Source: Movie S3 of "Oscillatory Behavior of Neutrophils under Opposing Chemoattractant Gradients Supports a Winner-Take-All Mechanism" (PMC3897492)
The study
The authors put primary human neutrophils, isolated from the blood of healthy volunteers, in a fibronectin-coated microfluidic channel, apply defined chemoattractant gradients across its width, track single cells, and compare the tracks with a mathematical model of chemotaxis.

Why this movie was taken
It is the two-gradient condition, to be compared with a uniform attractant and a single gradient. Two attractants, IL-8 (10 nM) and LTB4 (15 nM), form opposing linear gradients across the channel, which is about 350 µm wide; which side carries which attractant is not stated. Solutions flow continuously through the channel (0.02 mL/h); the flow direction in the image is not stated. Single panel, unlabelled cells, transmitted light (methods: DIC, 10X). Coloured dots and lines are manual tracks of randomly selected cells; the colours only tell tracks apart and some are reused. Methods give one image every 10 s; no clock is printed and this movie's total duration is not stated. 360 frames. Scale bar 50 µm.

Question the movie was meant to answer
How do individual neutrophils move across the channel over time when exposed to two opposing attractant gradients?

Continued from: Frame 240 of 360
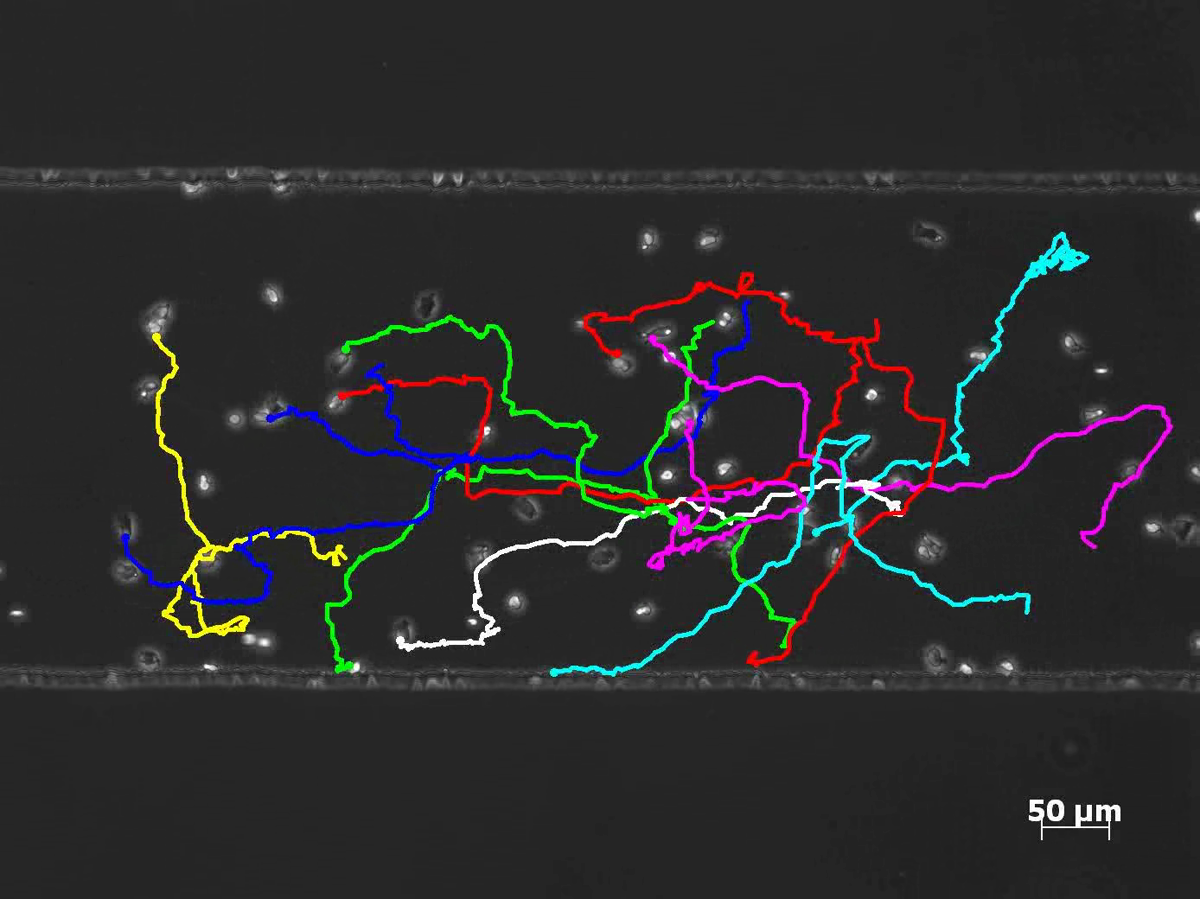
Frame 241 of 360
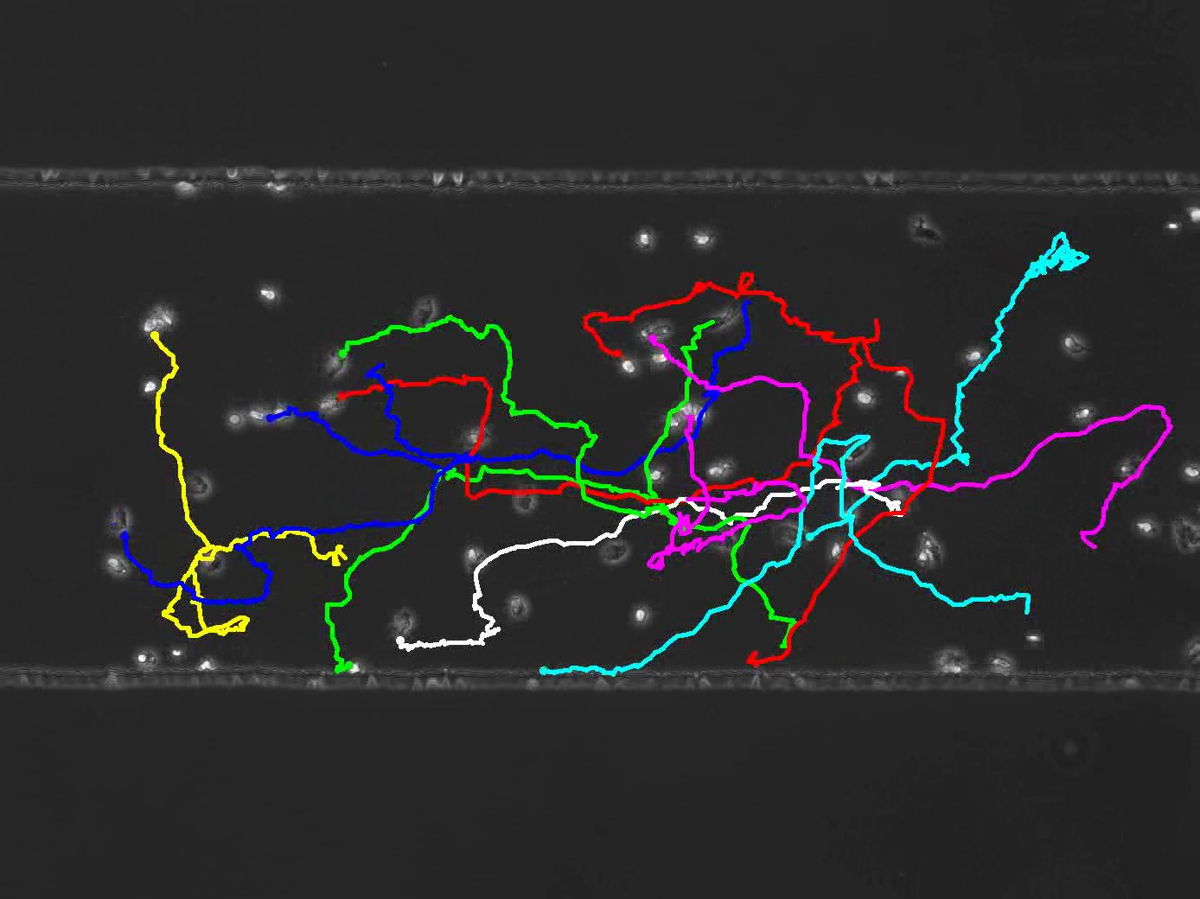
The neutrophils hold the courses they were on, as expected if established actin-rich fronts persist over tens of seconds. The cell at the lower wall slides roughly 8 µm farther along it. The former upper-wall lingerer, now in the lower half, advances about as far, mostly lengthwise in the shared direction but also slightly toward the lower wall. A cell left of centre in the upper half edges a few micrometres inward, while most other tracks, including the cell held at the lower wall, barely lengthen.

The wall slider is clearly still motile, so contact with the wall blocks its crossing without switching off its motor; contact guidance or the lengthwise bias could steer it. The 8 µm steps are not a burst of speed: cells across the field, tracked or not, shift about 3 µm here against about 1 µm between neighbouring images, so the recording probably skips some 20–30 s. Spread over that gap, the two cells crawl at roughly 15–25 µm/min, a usual pace. No tracked cell reverses, and so short an interval cannot test receptor switching.

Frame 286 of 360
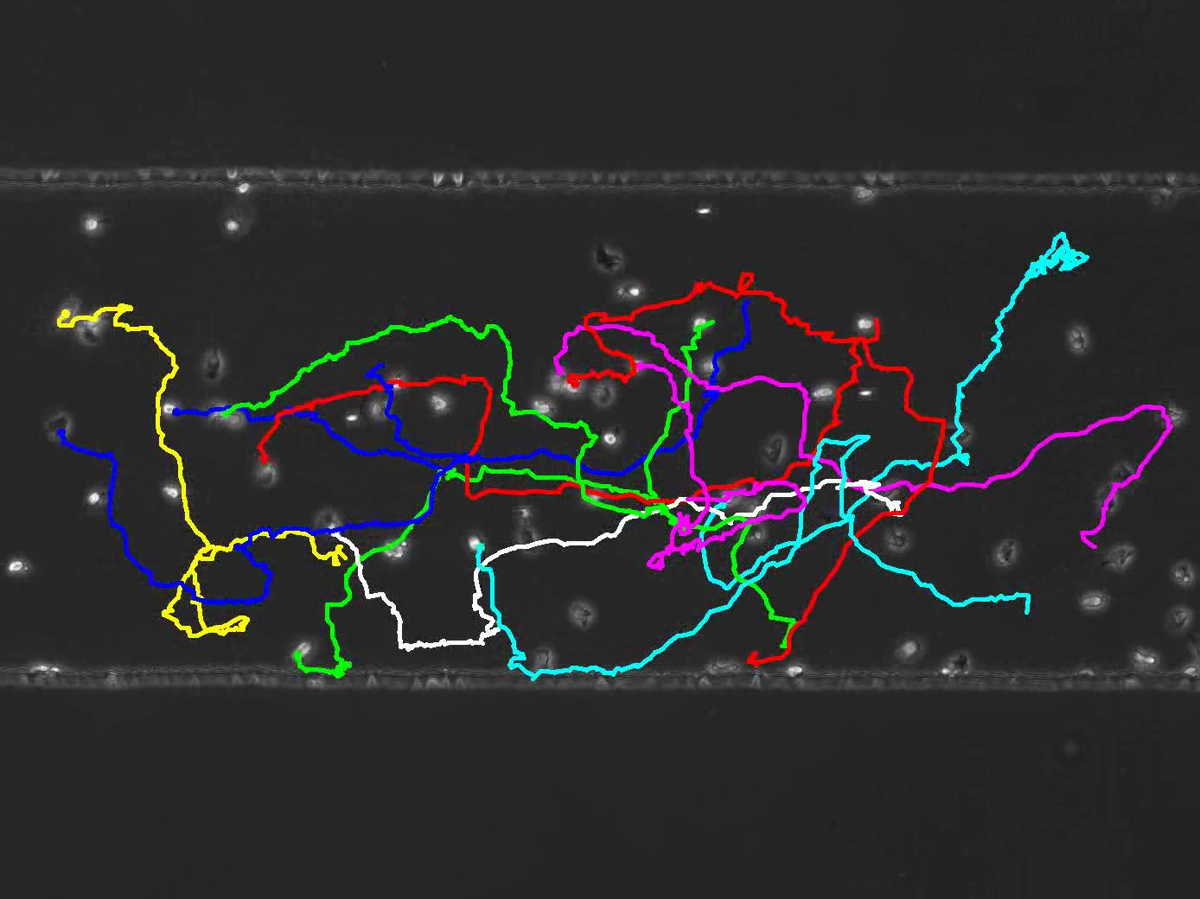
The neutrophils at the lower wall are now turning back, so reaching a source is not a final commitment. The wall slider leaves partway through this 7.5 minutes, after some eight to nine minutes at the wall, and climbs steadily about 90 µm to the outer edge of the central band, at roughly 15–20 µm/min. A cell crawling near that wall also climbs about 75 µm. The delay before leaving fits slow desensitisation to the nearby attractant, after which the distant one can reorient the front, though receptor state is not visible. The cell held at the wall still only slides along it, about 40 µm, so the delay varies between cells.

The upper half mirrors this: three tracked cells bend back toward mid-channel by about 30–50 µm, and the former looper stops climbing about 90 µm short of the wall and turns lengthwise. The former upper-wall lingerer also reverses in the lower half and climbs about 50 µm, and the left-hand cell keeps climbing, about 75 µm to the midline. Most paths keep the shared lengthwise bias.

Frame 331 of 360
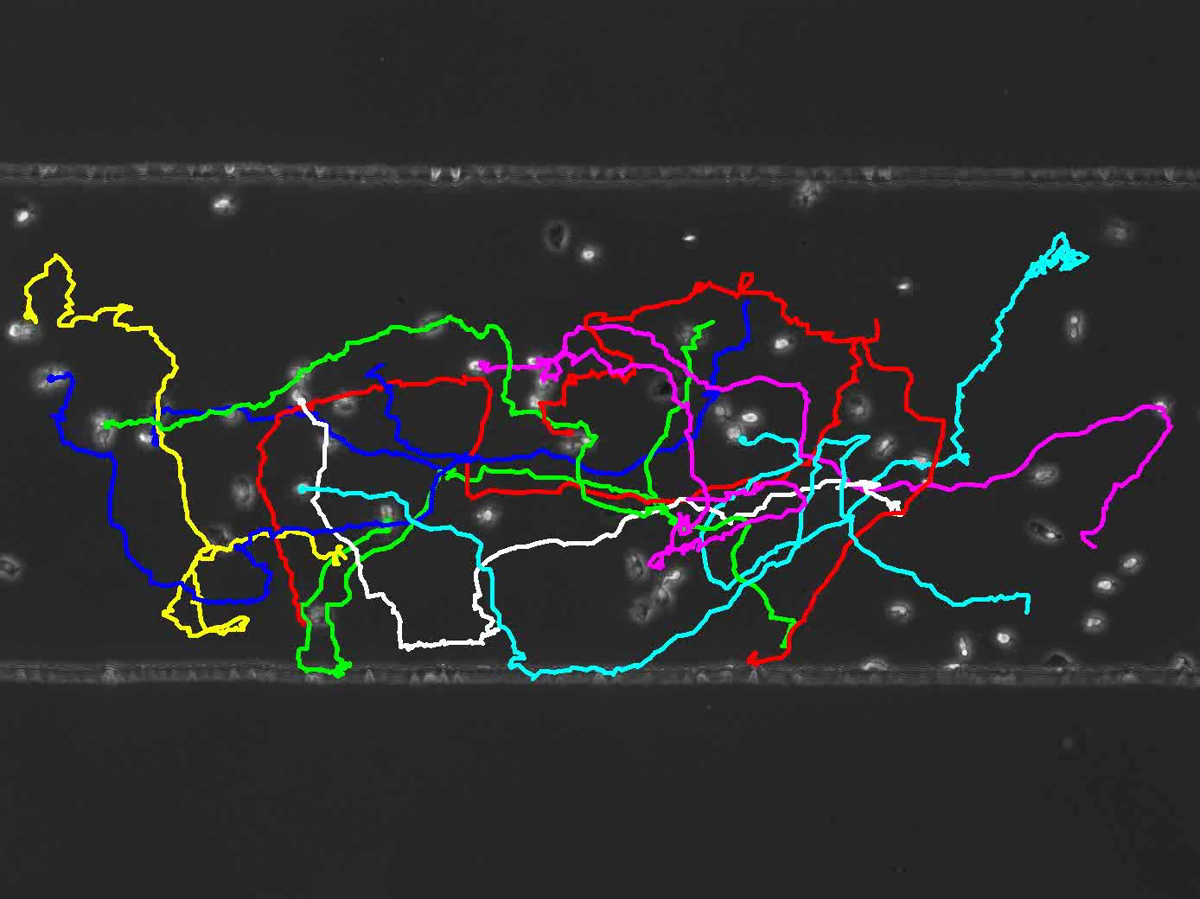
The last tracked neutrophil held at the lower wall now leaves it, so the wall was a long pause rather than a trap. After roughly 14 minutes there it climbs about 95 µm, and its path also runs some 60 µm against the shared lengthwise direction. Simple trapping or flow would not produce that path; it fits slow desensitisation to the nearby attractant, though receptor state remains unseen.

The clearest evidence comes from two cells that pass about 30 µm apart in the central band, heading opposite ways. One descends about 115 µm to near the lower wall; the other, recently near that wall, climbs about 95 µm past the midline. Both hold roughly 13–15 µm/min. With nearly the same local signals, their different exposure histories probably set direction, though front persistence may help maintain it.

Elsewhere, one upper-half cell climbs about 45 µm and drops back, while the former wall slider travels about 130 µm lengthwise. The population is still not settling.

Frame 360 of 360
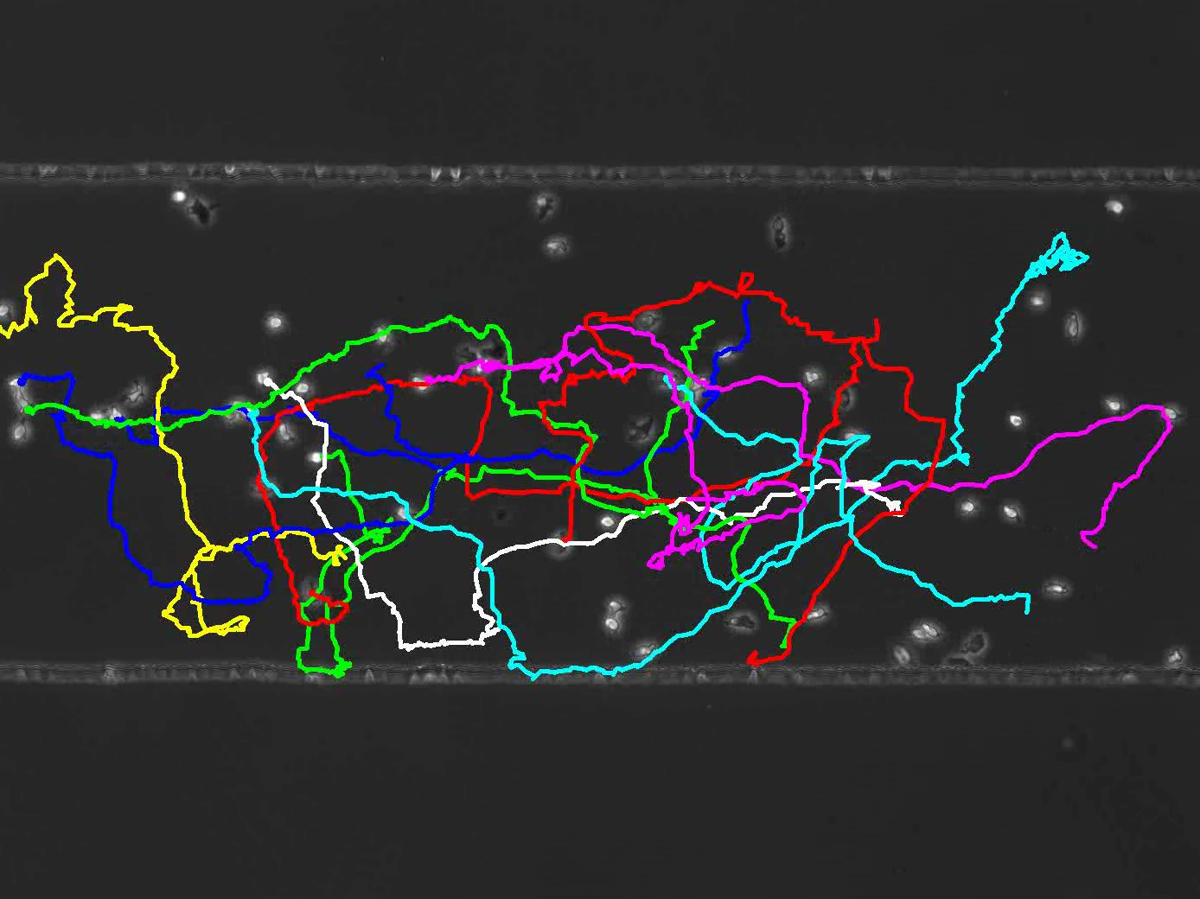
The neutrophils are still changing course as the movie ends, so neither attractant has won. Over nearly five minutes, one cell that has come down from the upper half leaves the midline and crawls about 75 µm into the lower half, while the former wall slider turns from lengthwise travel to climb about 55 µm to mid-channel. A third cell climbs some 45 µm into the upper half. The last cell to leave the lower wall briefly doubles back, then resumes climbing.

The two cells that passed each other now differ: the descender stops short of the lower wall and makes a small loop, and the climber slows and drifts lengthwise. Their fronts have perhaps lost a clear cue as nearby receptors desensitise. Several left-hand cells keep the lengthwise bias, one leaving the field.

Overall, many cells crossed and several reversed, often before reaching a source. In the study's shorter single-gradient movie, tracked cells climb toward the source without such long returns, so turning back goes with the second attractant. That fits alternating sensitivity to IL-8 and LTB4, but these tracks alone cannot exclude spontaneous turning or neutrophil-released LTB4.

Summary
Neutrophils crawl by amplifying small differences in receptor occupancy into an actin-rich front and a contractile rear. Here IL-8 and LTB4 call from opposite sides. At first the cells lie scattered and mostly rounded. By about 4 min several crawl inward, and by about 12 min tracked cells from both sides converge on a central band, some turning lengthwise. They do not settle: long reversals appear by about 19 min, and by about 34 min cells fan out toward both sides. Two reach the lower wall (by about 35 min) and leave it at about 43 and 49 min. Others turn well before a wall. Cells are still changing course at about 60 min. Sustained crawling was often 8–25 µm/min. The pattern fits receptors desensitising to the attractant being climbed, so the other regains influence. In earlier work neutrophils in opposing IL-8 and LTB4 gradients also moved toward the distant source, and a model needed desensitisation to reproduce this (PMC3084714). Receptor state was never visible here. Spontaneous turning and neutrophil-released LTB4 remain possible.

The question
Individual neutrophils neither commit to one source nor stop where the signals balance. Many move inward, cross the central band, and several later turn back, each on its own schedule, with pauses and lengthwise travel between crossings. In the study's single-gradient movie tracked cells climb one way without long returns, and in uniform LTB4 they wander over shorter distances, so the crossing and returning goes with two attractants; those movies are only a third as long. The movement is clear, but its cause is not, nor is a regular oscillation. Frame 71 shows convergence, frames 116 and 206 show reversal and fanning out, frame 241 shows cells held at the lower wall, and frames 286 and 331 show them leaving. Frame 360 shows the full, unsettled tracks. Few cells are tracked, most make only a few crossings, the side carrying each attractant is unknown, and a few joins in the recording, each probably missing about 20–30 s, make times slightly approximate.

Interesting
Most tracked cells drift the same way along the channel, and visible cells fall by roughly 40%. Most tracked cells in the uniform and single-gradient movies drift toward the same image side, so the bias does not depend on opposing gradients; shear is likely, and released LTB4 less so. Cells leaving the field or detaching could explain the loss. Reverse or vary the flow, and block LTB4 synthesis in the cells.

Tracked cells reach the lower wall, but none touches the upper one, although untracked cells appear there. One attractant might hold cells longer, or desensitise its receptor more slowly. Confidence is low with so few tracks. Swap the inlets, then track every cell.

Cells passing within about 35 µm head opposite ways, and the two wall pauses last about 9 and 14 min. Exposure history may act as a memory, or cells may differ in receptor number. The behaviour is clear; the explanation is moderately likely. Pre-expose cells to one attractant, image labelled receptor internalisation during turns, and test BLT1 or CXCR1/2 blockers.

